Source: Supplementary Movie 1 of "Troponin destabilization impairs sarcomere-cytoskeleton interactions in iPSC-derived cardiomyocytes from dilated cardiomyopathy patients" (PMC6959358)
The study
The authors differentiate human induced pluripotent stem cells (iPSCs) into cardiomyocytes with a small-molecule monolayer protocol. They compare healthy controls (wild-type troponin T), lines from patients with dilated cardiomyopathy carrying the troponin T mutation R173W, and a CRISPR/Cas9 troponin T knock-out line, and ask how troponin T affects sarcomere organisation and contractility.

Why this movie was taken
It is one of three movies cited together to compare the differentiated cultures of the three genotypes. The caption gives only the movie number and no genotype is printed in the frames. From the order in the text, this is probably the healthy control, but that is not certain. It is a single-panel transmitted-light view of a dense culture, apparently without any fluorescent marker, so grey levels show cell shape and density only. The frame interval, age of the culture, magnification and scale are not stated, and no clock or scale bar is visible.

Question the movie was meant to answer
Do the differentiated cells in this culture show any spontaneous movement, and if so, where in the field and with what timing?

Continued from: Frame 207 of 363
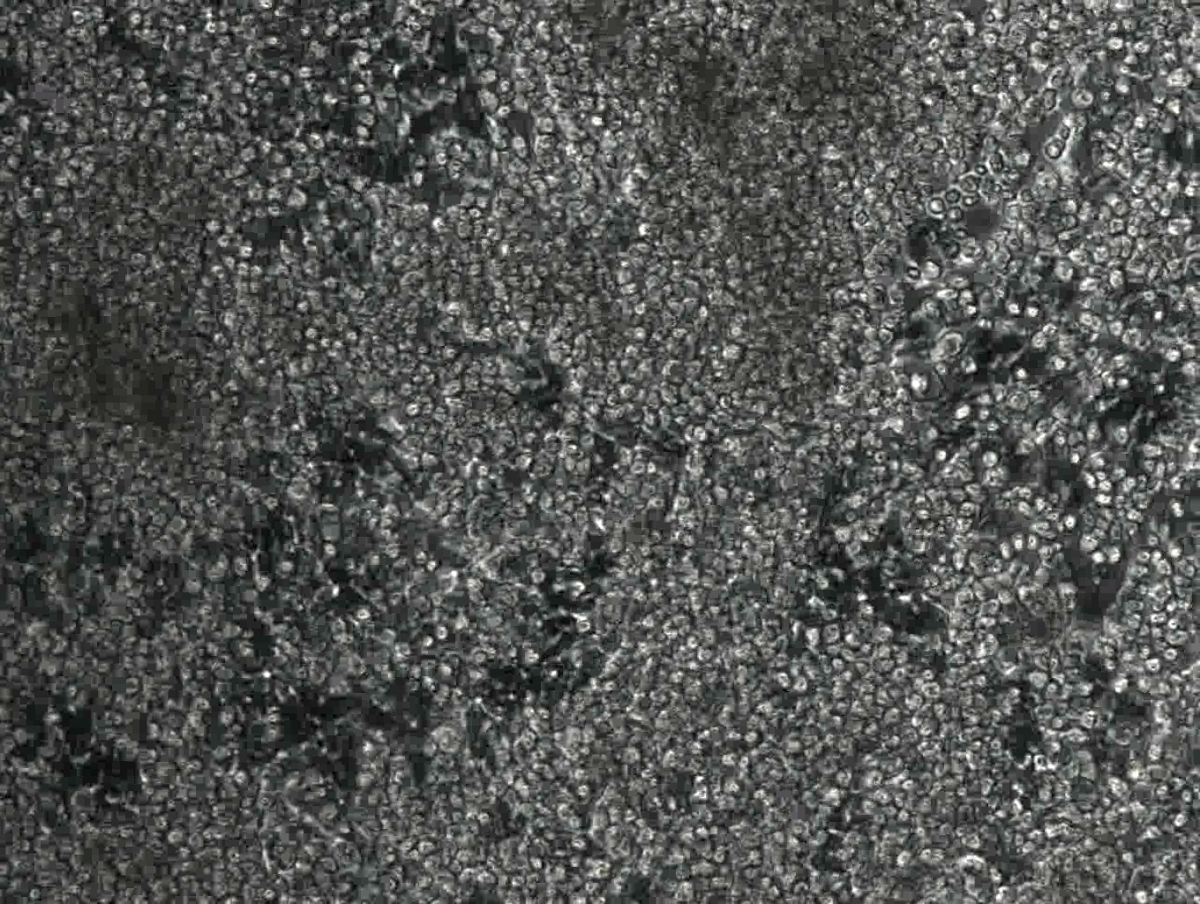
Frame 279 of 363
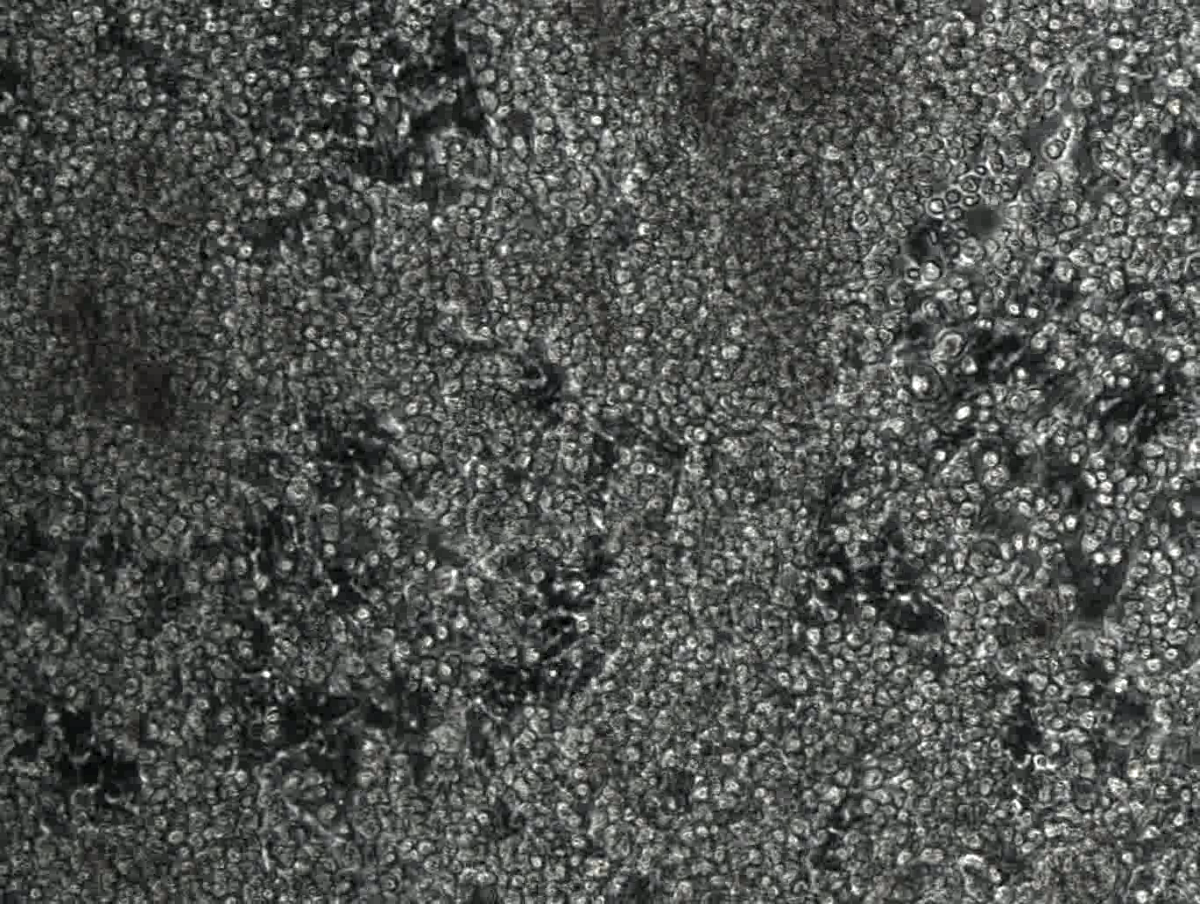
The culture still beats, and its mechanical state is essentially unchanged: force-producing cells remain attached to their neighbours, and the loose region still recoils after each pull. Three beats start at about frames 212, 235 and 260. Before the last, the cells are at rest around frames 256 to 258. The gap below the large rounded cell begins to open at 259, is widest around 266 to 273 and then shuts in one abrupt step near 276. The flat dark patch blurs by 263 and is round again by 279.

Crowded cells in every part of the field shift during these beats. Those far from the loose region move within about three frames of onset and then ease back over several frames, so rapid activation with a somewhat slower release is visible there rather than in the gap.

The intervals are about 24, 23 and 25 frames. The longer pause near frame 160 has therefore not developed into slowing; an occasional late beat fits better. Control versus R173W remains unresolved.

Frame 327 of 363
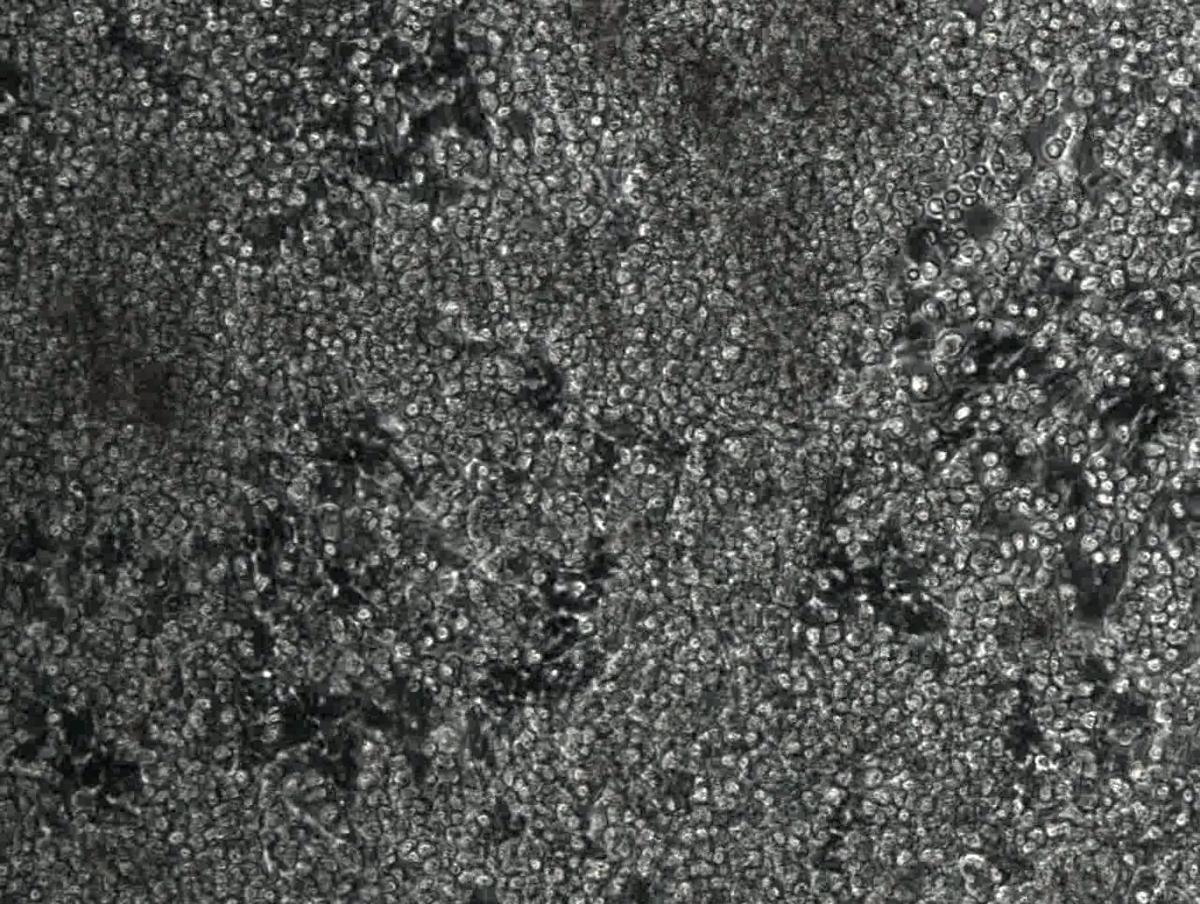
The culture completes two more beats and returns to the same resting state, so its contractile cells and their attachments show no visible fatigue. They begin at about frames 284 and 308. The sheet is still recoiling at frame 303 and rests only at about 306 to 308. At 309 the crowded cells far from the loose region and the tissue around the flat dark patch are already shortening, and the patch itself loses its outline by 313. The patch stays distorted through 321, begins to recover by 322 and is round again at 327.

The patch distorts over about seven frames and recovers over roughly twice as long, which could fit rapid thin-filament activation followed by slower calcium reuptake. The later pull of other crowded cells would also delay its recovery, so the two cannot be separated here. The relaxed pause before each beat is short, only about a fifth of the cycle.

Both intervals are about 24 frames. Counting from frame 7, the average is about 25, so the pacemaker is steady over the long run. Control versus R173W remains unresolved.

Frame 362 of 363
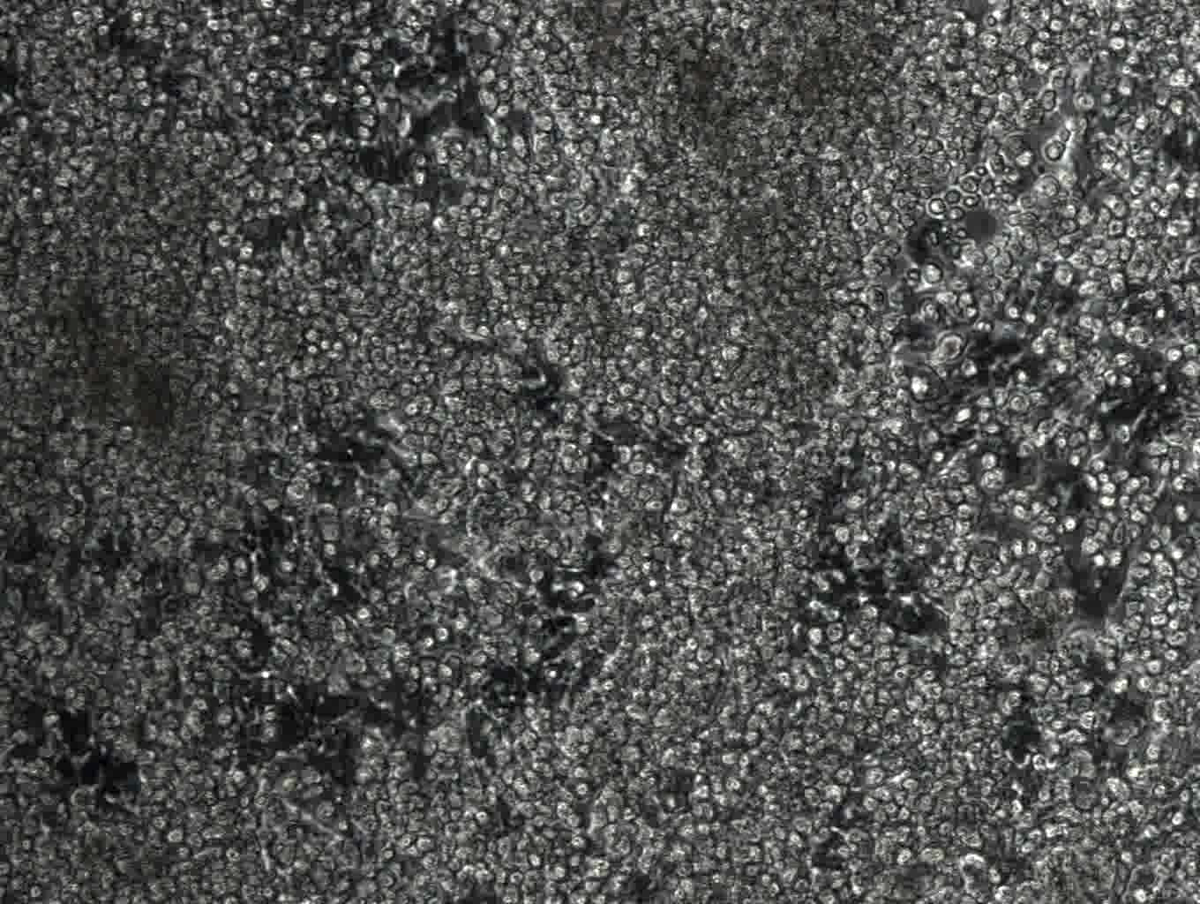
The culture completes one more beat and ends the movie relaxed, still without visible fatigue. The cells rest at about frame 333, and contraction starts at about 335. The crowded cells far from the loose region and the tissue around the flat dark patch shorten first; the dark gap below the large rounded cell is opening by 338 and is widest around 341 to 348, while other crowded cells are pulled inward. The gap narrows at 349 and is closed by 352. The patch is round again by about 353, and the sheet settles to rest from 356 to 362.

This onset follows the previous one by about 27 frames, within the range of most earlier intervals. The pacemaker is therefore roughly regular, although the rate in real time remains unknown.

Movement is easiest to see where cells are sparse, but the crowded sheet moves as much or more. The loose region is stretched while the crowded tissue around it draws together, so the force probably arises largely in the denser areas. Sustained beating argues against the knock-out but cannot separate control from R173W.

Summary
This iPSC-derived culture beats spontaneously throughout the movie, and the whole visible sheet takes part. It starts late in the recoil of one beat, then begins 14 more, at about frames 7, 31, 55, 78, 105, 131, 161, 188, 212, 235, 260, 284, 308 and 335, on average about 25 frames apart. Within each beat the crowded cells far from the loose region and the tissue around the flat dark patch shorten first, by about 1.5 to 3 per cent. Other crowded areas, beyond the central gaps and at the far side of the loose region, reach their strongest shortening about 8 frames later. The sparse part of the loose region is stretched by about 2.5 per cent meanwhile, so its gap opens with the first group and closes as the second lets go. Cells return almost to their starting places after every beat, so attachments recoil elastically, with no visible fatigue or migration.

Probably pacemaker-like cells trigger action potentials that spread through gap junctions. Calcium binding to troponin, anchored to tropomyosin by troponin T, would then let myosin pull on actin; calcium reuptake and cross-bridge detachment would allow relaxation. None of these molecules is visible here.

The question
The culture moves spontaneously and repeatedly, across the whole field. Every part shifts by roughly a tenth to a sixth of a cell spacing in each beat, with the largest shifts in crowded areas far from the loose region; the loose region is only where movement is easiest to see. The sheet is moving or displaced for about four fifths of each cycle and rests for the remainder. Most intervals are 23 to 27 frames, but no frame interval is given, so beats per minute are unknown; new images arrive only about every 3.3 frames, which limits the timing. The same measurement finds repeated movement in one companion movie and none in the other, so the motion is not a product of the method. Sustained beating argues against the knock-out by mechanism, but cannot separate control from R173W: cardiomyocytes with R173W also beat, with weaker contraction and slower relaxation reported (PMC9061684).

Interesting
First, the pacemaker is mostly regular with one clearly long interval, about 30 to 32 frames, between the beats near 131 and 161. It could mean a late pacemaker discharge. Confidence is moderate, because one stored image within the pause is a repeat and could hide a recording stall; longer, calibrated voltage imaging would test it.

Second, contraction is not simultaneous: the two groups of crowded areas are offset by about a third of a cycle, and the compliant loose region is stretched between them. I am confident of the sequence but not of its cause, which could be slow or blocked conduction, differences in activation between cell groups, or early cells being re-stretched by stronger neighbours. Voltage or calcium mapping with traction-force microscopy and cardiac troponin staining would separate these.

Third, slower recovery than onset is seen only in places. The gap closes at least as fast as it opens, whereas crowded cells far from it shorten over about 4 to 5 frames and relax over about 10. This could reflect calcium reuptake, cross-bridge detachment or passive recoil. Confidence is low to moderate at this sampling; high-speed motion tracking with simultaneous calcium imaging, with and without SERCA inhibition, could separate them.

